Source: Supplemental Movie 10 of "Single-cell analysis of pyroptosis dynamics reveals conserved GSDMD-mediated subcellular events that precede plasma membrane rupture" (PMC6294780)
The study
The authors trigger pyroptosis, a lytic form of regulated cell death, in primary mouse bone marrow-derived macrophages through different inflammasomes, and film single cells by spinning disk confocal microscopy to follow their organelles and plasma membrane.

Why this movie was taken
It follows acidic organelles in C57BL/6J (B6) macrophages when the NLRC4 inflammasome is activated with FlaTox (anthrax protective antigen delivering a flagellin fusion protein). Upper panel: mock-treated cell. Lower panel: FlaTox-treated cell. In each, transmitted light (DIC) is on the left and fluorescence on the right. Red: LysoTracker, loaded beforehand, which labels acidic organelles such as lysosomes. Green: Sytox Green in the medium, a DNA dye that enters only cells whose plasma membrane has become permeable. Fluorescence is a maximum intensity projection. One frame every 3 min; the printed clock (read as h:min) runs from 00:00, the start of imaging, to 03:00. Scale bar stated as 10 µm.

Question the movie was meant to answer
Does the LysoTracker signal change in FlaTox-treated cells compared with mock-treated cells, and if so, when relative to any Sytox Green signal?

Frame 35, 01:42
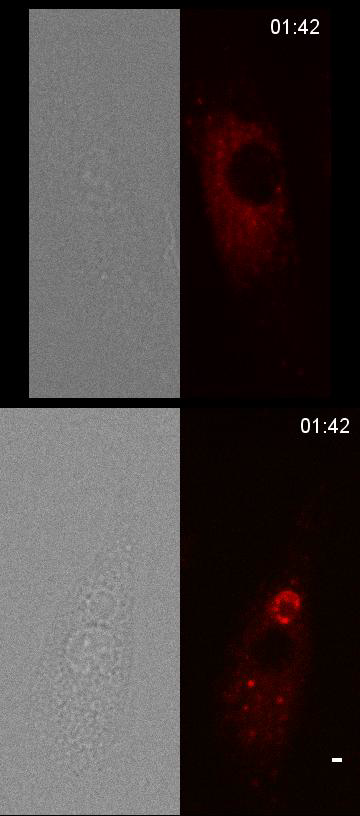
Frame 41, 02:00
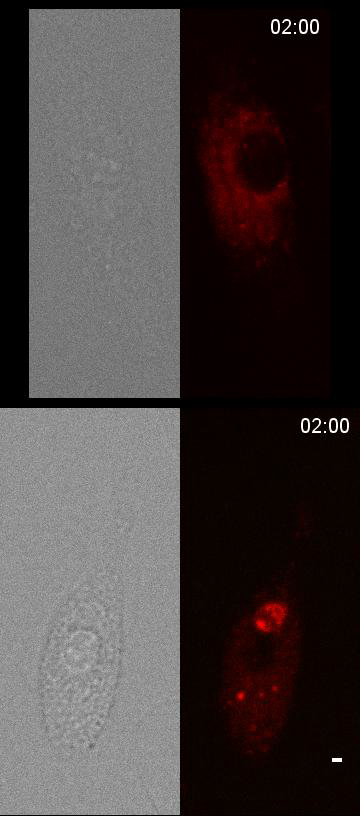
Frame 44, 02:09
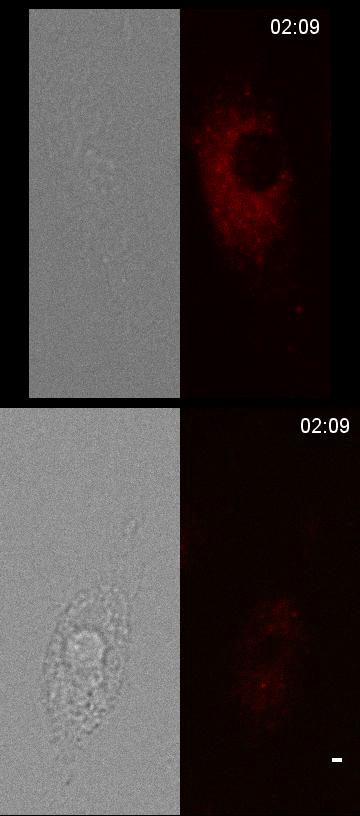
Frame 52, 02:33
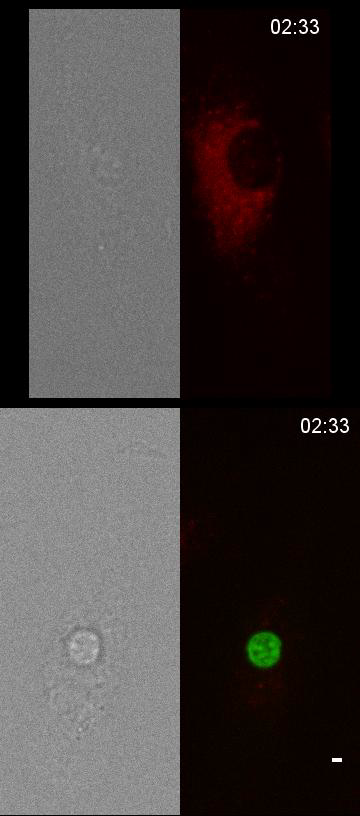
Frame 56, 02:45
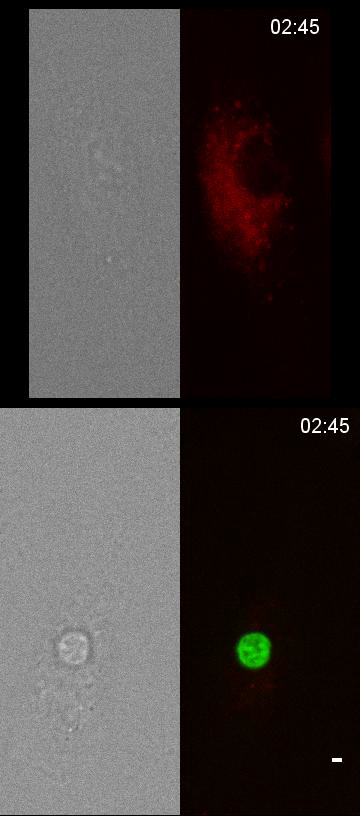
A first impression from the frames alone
Acidic organelles lose LysoTracker before the nucleus takes up Sytox. Frames: the ring is bright at 02:06 and gone at 02:09 with no nuclear Sytox. Notes record a trace at 02:12 and clear signal at 02:15, and Sytox is still weak at 02:18. The mock cell keeps its LysoTracker. Known: LysoTracker retention needs a proton gradient and an intact organelle membrane. Inference: lysosomes fail before the plasma membrane passes enough Sytox to detect. This could be gasdermin D acting on lysosomes, or ion and ATP imbalance from small early plasma membrane pores that Sytox does not report. The order is clear for this cell, but the cause is open.

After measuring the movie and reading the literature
Acidic compartments fade minutes before the death dye
In this one dying macrophage the dye marking acidic compartments is lost within a single three-minute frame, about two frames before a DNA dye clearly enters the nucleus, which is the result the source paper itself reports and plots, although its single-cell curves show that not every cell follows this order.

What cannot be tested comes first: the paper has no LysoTracker data in GSDMD-deficient cells, no pH or ion readout in the same cell, and one frame per three minutes. The order can be measured; its cause cannot.

The observation is real in the one FlaTox cell shown. LysoTracker is steady until 02:06 and then loses about three quarters of its summed signal by 02:09 (311,030 to 82,326); the bright ring collapses in the same interval (162 to 43). Nuclear Sytox is at background at 02:09, still within its earlier range at 02:12, and clearly raised at 02:15. The lag is about two frames. Background and mock signal hold steady, and DIC still shows a textured cell when the red has gone.

Two measurements limit the wording. Diffuse cytoplasmic red goes together with the ring, so this is loss from the whole cell. Small puncta seem to fade one frame before the ring, but their contrast had been equally low in 23 of 42 earlier frames, so I do not keep that.

In Movie 9 (one LeTx cell) red falls from 320,330 to 148,447 between frames 85 and 89, with Sytox rising from about frames 90-91; the loss is partial and the mock is level. In Movie 8 mitochondrial TMRM collapses one frame before Sytox, so early loss is not special to lysosomes.

The source paper reports this: a Results section with a 6-9 minute lead, Fig. 4c showing what appears to be this cell, and Fig. 4d plotting 19 cells. Supplementary Fig. 5b tempers it. By eye, 11 of 19 FlaTox cells have fallen by 15% or more at -3 min, and six or seven fall only at or after Sytox positivity. The order holds for a majority, not all, and the abrupt loss in this movie is not typical of the gradual traces.

'Lysosomes fail before the plasma membrane passes enough Sytox' is supported as an order of detection only. LysoTracker reports acid retention, and Sytox must build up on DNA (established knowledge). The likeliest cause, inferred, is small plasma-membrane pores upsetting ions and energy: Ca2+ entry leads PI by 6-9 min with FlaTox, and GSDMD loss prevents early Ca2+ entry and mitochondrial decay after LPS. But several cells lose LysoTracker earlier than that, so direct lysosomal damage stays open. Lethal-toxin work found lost acidity with LysoTracker Red retained.

Verdict: true, but it is the source paper's own headline for this movie. Nothing new remains.

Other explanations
(1) GSDMD or downstream proteases damage lysosomes directly and first. For: the early-falling traces in Suppl Fig 5b; cathepsin B release (but with kinetics comparable to cytosolic proteins); a review lists lysosomes as gasdermin targets. Against: untested here, since FlaTox/LeTx drive apoptosis in GSDMD-null cells; in lethal-toxin-treated RAW cells LysoTracker Red stayed on lysosomes up to and after death. Inferred; about 0.25. (2) Detection lag: the plasma membrane opens near 02:06-02:09 and Sytox takes minutes to show. For: Sytox in this cell climbs for over 20 min; DIC changes precede the red drop; the 02:12 hint. Against: leads of 12 min or more in some plotted cells. Inferred; about 0.25 for this cell. (3) Bleaching, focus, display or splice artefact. Against: one-frame loss with steady background and mock, repeat in Movie 9. Below 0.02.

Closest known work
PMC6294780 (opened, source): same movie, same claim, population plots; nothing is left as new in the finding. PMC2775945 (opened, passages): anthrax lethal toxin causes Nlrp1b-dependent loss of lysosomal acidity (acridine orange); same idea of lysosomal failure in pyroptosis, but LysoTracker Red stayed until after death and the trigger is LT. PMC10611922 (opened, passages): organelles stay in pyroptotic corpses and organelle dyes are retained while cytosolic dye is lost; a contrast. PMC12631165 (opened, passages): review listing lysosomal permeabilisation by gasdermins.

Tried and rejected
Rejected: 'all cells follow this order' (Suppl Fig 5b: 11 of 19 by -3 min). Rejected: the first reader's 02:12 Sytox trace as a measured signal (2.15, within earlier 1.5-2.5). Weakened: puncta-before-ring. Replaced: green measures contaminated by scale-bar pixels in a check (baseline about 11) and overlay pixels for Movie 8 in a check, with checks. Corrected: my first report misassigned DIC texture values; 4.94 is 02:06, 5.55 is 02:09, 4.27 is 02:12. Bleaching and display scaling rejected; defocus judged unlikely, not formally excluded. Not run: GSDMD-null, pH sensor or faster sampling (no data).

